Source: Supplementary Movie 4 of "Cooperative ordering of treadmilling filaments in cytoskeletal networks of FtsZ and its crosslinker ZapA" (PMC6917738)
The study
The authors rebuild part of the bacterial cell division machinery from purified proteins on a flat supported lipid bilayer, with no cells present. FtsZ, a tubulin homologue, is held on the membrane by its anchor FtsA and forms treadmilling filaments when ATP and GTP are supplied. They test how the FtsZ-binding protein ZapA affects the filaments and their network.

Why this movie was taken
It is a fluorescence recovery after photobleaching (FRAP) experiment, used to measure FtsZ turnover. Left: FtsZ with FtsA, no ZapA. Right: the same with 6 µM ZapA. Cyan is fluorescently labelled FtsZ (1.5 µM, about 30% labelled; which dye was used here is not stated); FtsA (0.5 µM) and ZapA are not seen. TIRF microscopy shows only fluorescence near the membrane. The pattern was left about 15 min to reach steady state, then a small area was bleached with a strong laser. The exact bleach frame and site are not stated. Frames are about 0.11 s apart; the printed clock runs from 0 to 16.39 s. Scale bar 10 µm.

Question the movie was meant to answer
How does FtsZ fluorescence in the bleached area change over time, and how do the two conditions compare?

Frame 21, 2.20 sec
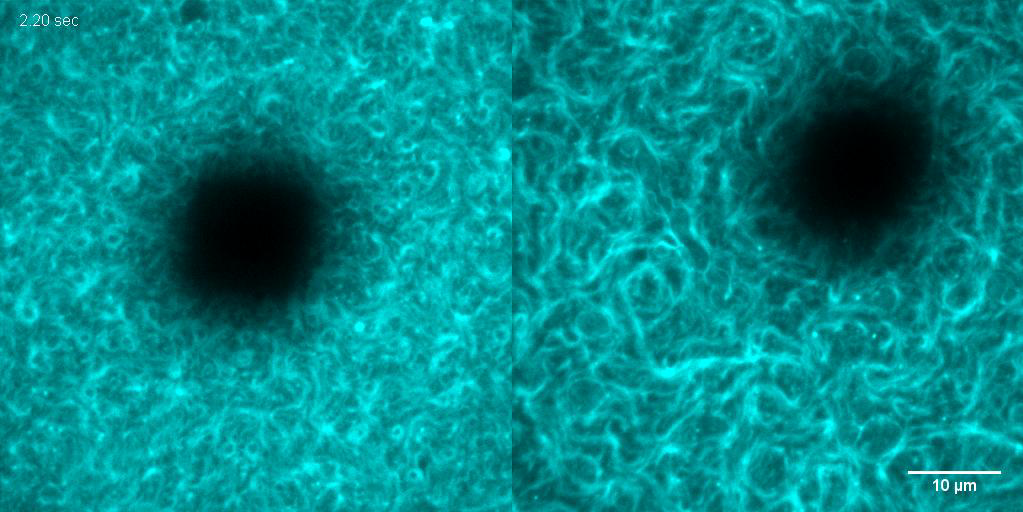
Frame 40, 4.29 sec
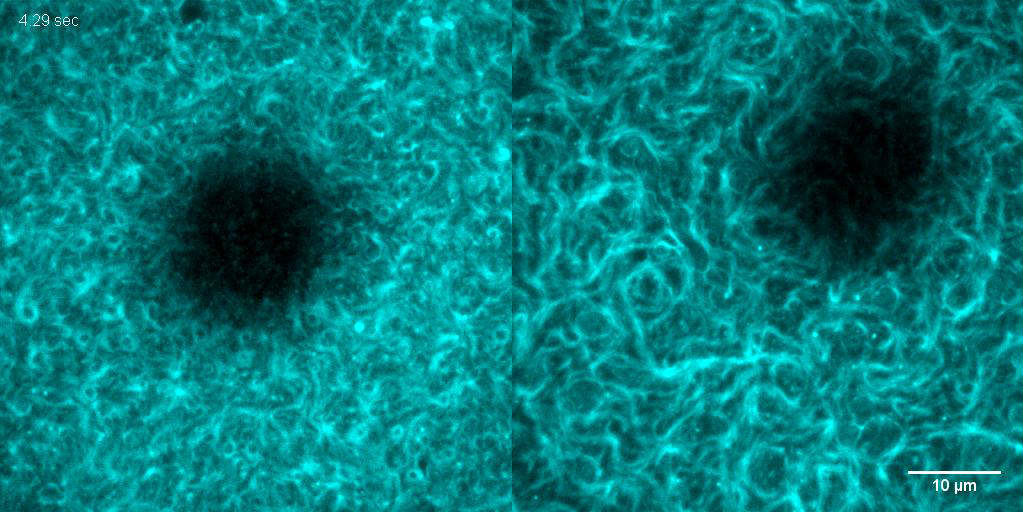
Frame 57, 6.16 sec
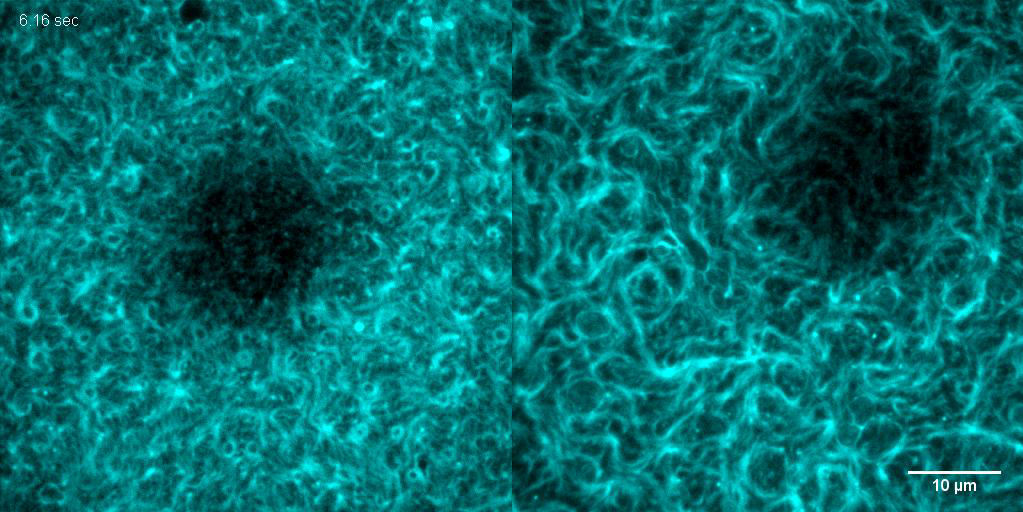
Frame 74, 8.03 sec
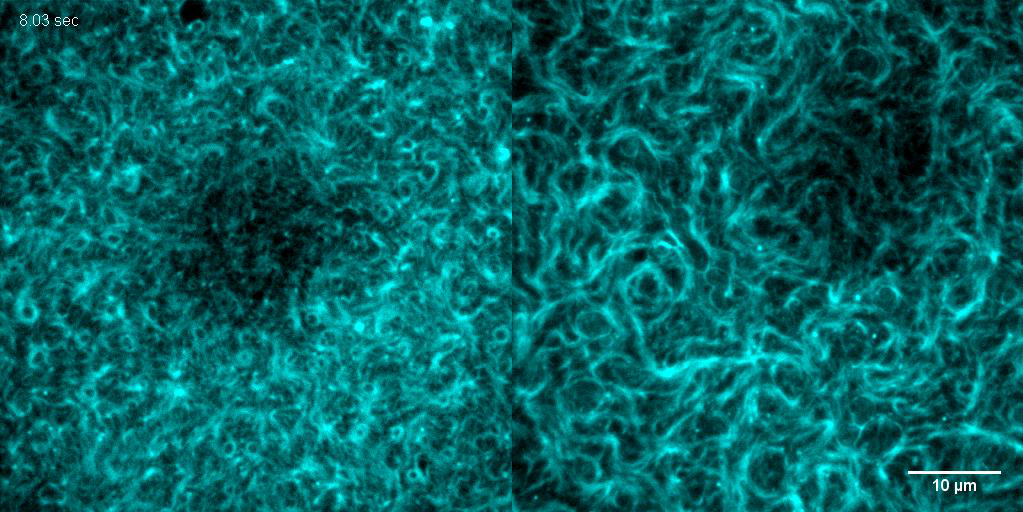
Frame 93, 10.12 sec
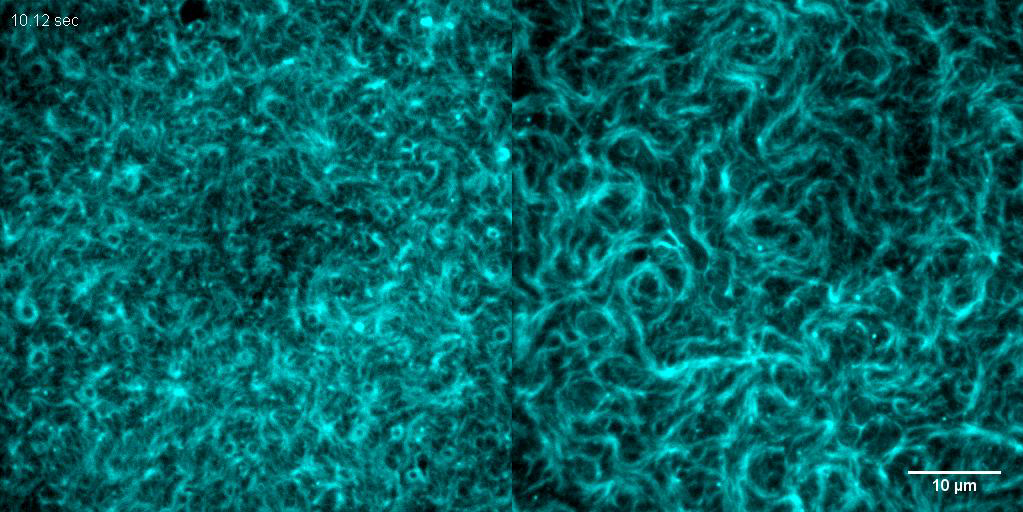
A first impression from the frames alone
FtsZ recovery may speed up relative to a single exponential, as conveyor-like loss from filament ends would. The corrected recoveries in the notes do not fit one rate constant. Read as 1-exp(-kt), the values without ZapA give about 0.15 per s at 2 s, 0.165 at 4 s, 0.175 at 6 s and 0.19 at 10-14 s. With ZapA they rise from about 0.12 to 0.19 per s. Random exchange with equally available sites gives a constant rate. Treadmilling filaments of similar length lose subunits in order of age, so recovery should be closer to linear, with a rising apparent rate. This is inference: the curve shape may hold filament-length information that a half-time discards. Alternatives are a brief local lack of unbleached FtsZ in solution, a wrong zero level caused by the per-frame display black, or over-correction for bleaching in the reference area.

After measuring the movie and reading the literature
Bleached FtsZ recovers at a rising rate
In both of two bleached FtsZ networks fluorescence returned with a rising rather than constant rate, which fits treadmilling filaments losing mainly their oldest subunits, but slow refilling of bleached protein in the solution above could also produce much of it.

In a treadmilling FtsZ filament subunits join at one end and leave at the other. If exit follows age, a bleached network should not recover with one rate constant: the apparent rate should climb as dark subunits reach the exit. The tests that would settle this (spot sizes, a GTPase-slow mutant, raw data, more patches) cannot be run here.

The observation holds in 2 of 2 patches, one without and one with ZapA. Each frame's brightness is rescaled, but this can be undone using the network far from the spot. The rate then rises from 0.149 to about 0.187 per second without ZapA and from 0.115 to 0.176 with it, flattening after some seconds. An artificial exponential recovery passed through similar rescaling comes back exponential. One exponential leaves structured errors; a peaked-lifetime model fits four to six times better.

The cause is less certain. Independent support comes from the single-molecule movie, where supply plays no part: molecules become more likely to vanish the longer they have been bound. This appears at 5 of 5 detection thresholds with ZapA but only 3 of 5 without. The tracked lifetimes predict a deviation of the right sign but too small, and in the wrong order: recovery deviates more with ZapA, tracks deviate less. ZapA itself, not a filament subunit, recovers without a lag.

The serious rival is solution supply. A strong beam may also bleach protein above the membrane and delay bright replacements. Simulation gives a similar curve, close to the patch with ZapA, and little centre-edge difference, so the radial test cannot exclude it. Fits with a partly dark column are poorer than the age model and miss the prompt first signal, but they are good, and the same model can fit ZapA. I put age-dependent loss at about one half and supply at about 40%; a mixture is plausible. That the ageing is end-loss is inference.

The paper's mean FRAP curves (n=6 and 7) bend the same way, read by eye, but the authors fitted one exponential and used only the times. The nearest paper opened, PMC11473364, already builds age-dependent loss into an FtsZ model and compares lifetime distributions; what is left as new is the recovery shape. Movie half-times are shorter than those reported, for reasons I could not find, so shape is safer than absolute rate.

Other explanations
(a) Supply lag from bleached protein in solution: about 40% as main cause. For: a fully dark 10 um column at D=50 simulates exponents 1.26-1.29 (1.13-1.17 with plateau fixed), close to the right patch (1.21; 1.19), with nearly equal core and edge rates; so my lack of a centre-edge difference does not exclude it, contrary to the first reader's proposed test. A partly dark column fits to rms 0.0044-0.0068 left and 0.0049-0.0110 right, far better than one exponential, with the same three parameters as the age model (0.0027). The left halo (100-200 px) lags, suggesting dark protein spreads. Against: it underpredicts the return at 0.33 s (at most 0.042 vs 0.061 left, 0.029 vs 0.039 right), though the age model also misses a little there on the left; most fully dark 10 um columns fit worse; ZapA shows no lag, but a partly dark column also fits ZapA, so that control is not decisive. It cannot explain the single-molecule rise.
(b) Rebinding of dark FtsZ alone: simulated exponent 0.97-1.00, no rise.
(c) Display black level or wrong zero: about 3%; synthetic control negative.
(d) Over-correction for imaging bleaching: about 5%; raw intensity is lost. Free plateaus of 0.97-0.99 speak against it.
(e) Photodamage to filaments: untestable here, low.
(f) For Movie 5 only: tracker or detection effects; the threshold dependence without ZapA keeps this open.

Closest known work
Nearest: PMC11473364 (opened in passages). Its FtsZ model makes tail loss more probable with time since incorporation, giving a typical monomer lifetime, and compares simulated with measured in vitro lifetime distributions. Same: age-dependent FtsZ loss on FtsA bilayers. Differs: no FRAP shape in passages read; its Supplementary Figs 4-5 (lifetimes) not seen, so the lifetime part may already be shown there. Left as new: the shape of FtsZ recovery.
PMC5979038 (opened): FtsZ-YFP-mts mean residence 11.5 s used with speed to infer length; not shape.
PMC9098913 (opened): FtsZ/FtsA tracking, FRAP of FtsA with exchange plus diffusion; no FtsZ recovery shape seen.
PMC9536589 (opened): FRAP theory for moving filaments; finds length not encoded in its profiles; transport, not subunit turnover.
PMC7148320 (opened): treadmilling actin FRAP fitted with one exponential, local depletion effects; supports the supply rival.
Other search hits not opened.

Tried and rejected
Single exponential with free plateau, jump, or both: rejected. Two-step supply model: rms 0.010-0.011, with jump about 0.006. Display-scaling artefact: rejected with synthetic data. Centre-versus-edge supply test: dropped, not discriminating at D=50. The Movie 9 track result in a check (falling loss rate) used the brightest channel and so mixed in the cyan FtsZ image; I no longer rely on it. The red-channel repeat (5,037 tracks, CV 1.76, predicted exponent 0.70) agrees in direction but dense spots and linking errors could cause it. Simulated-molecule controls were run once each, at one threshold. The gamma fit to ZapA FRAP ended near its parameter limit.

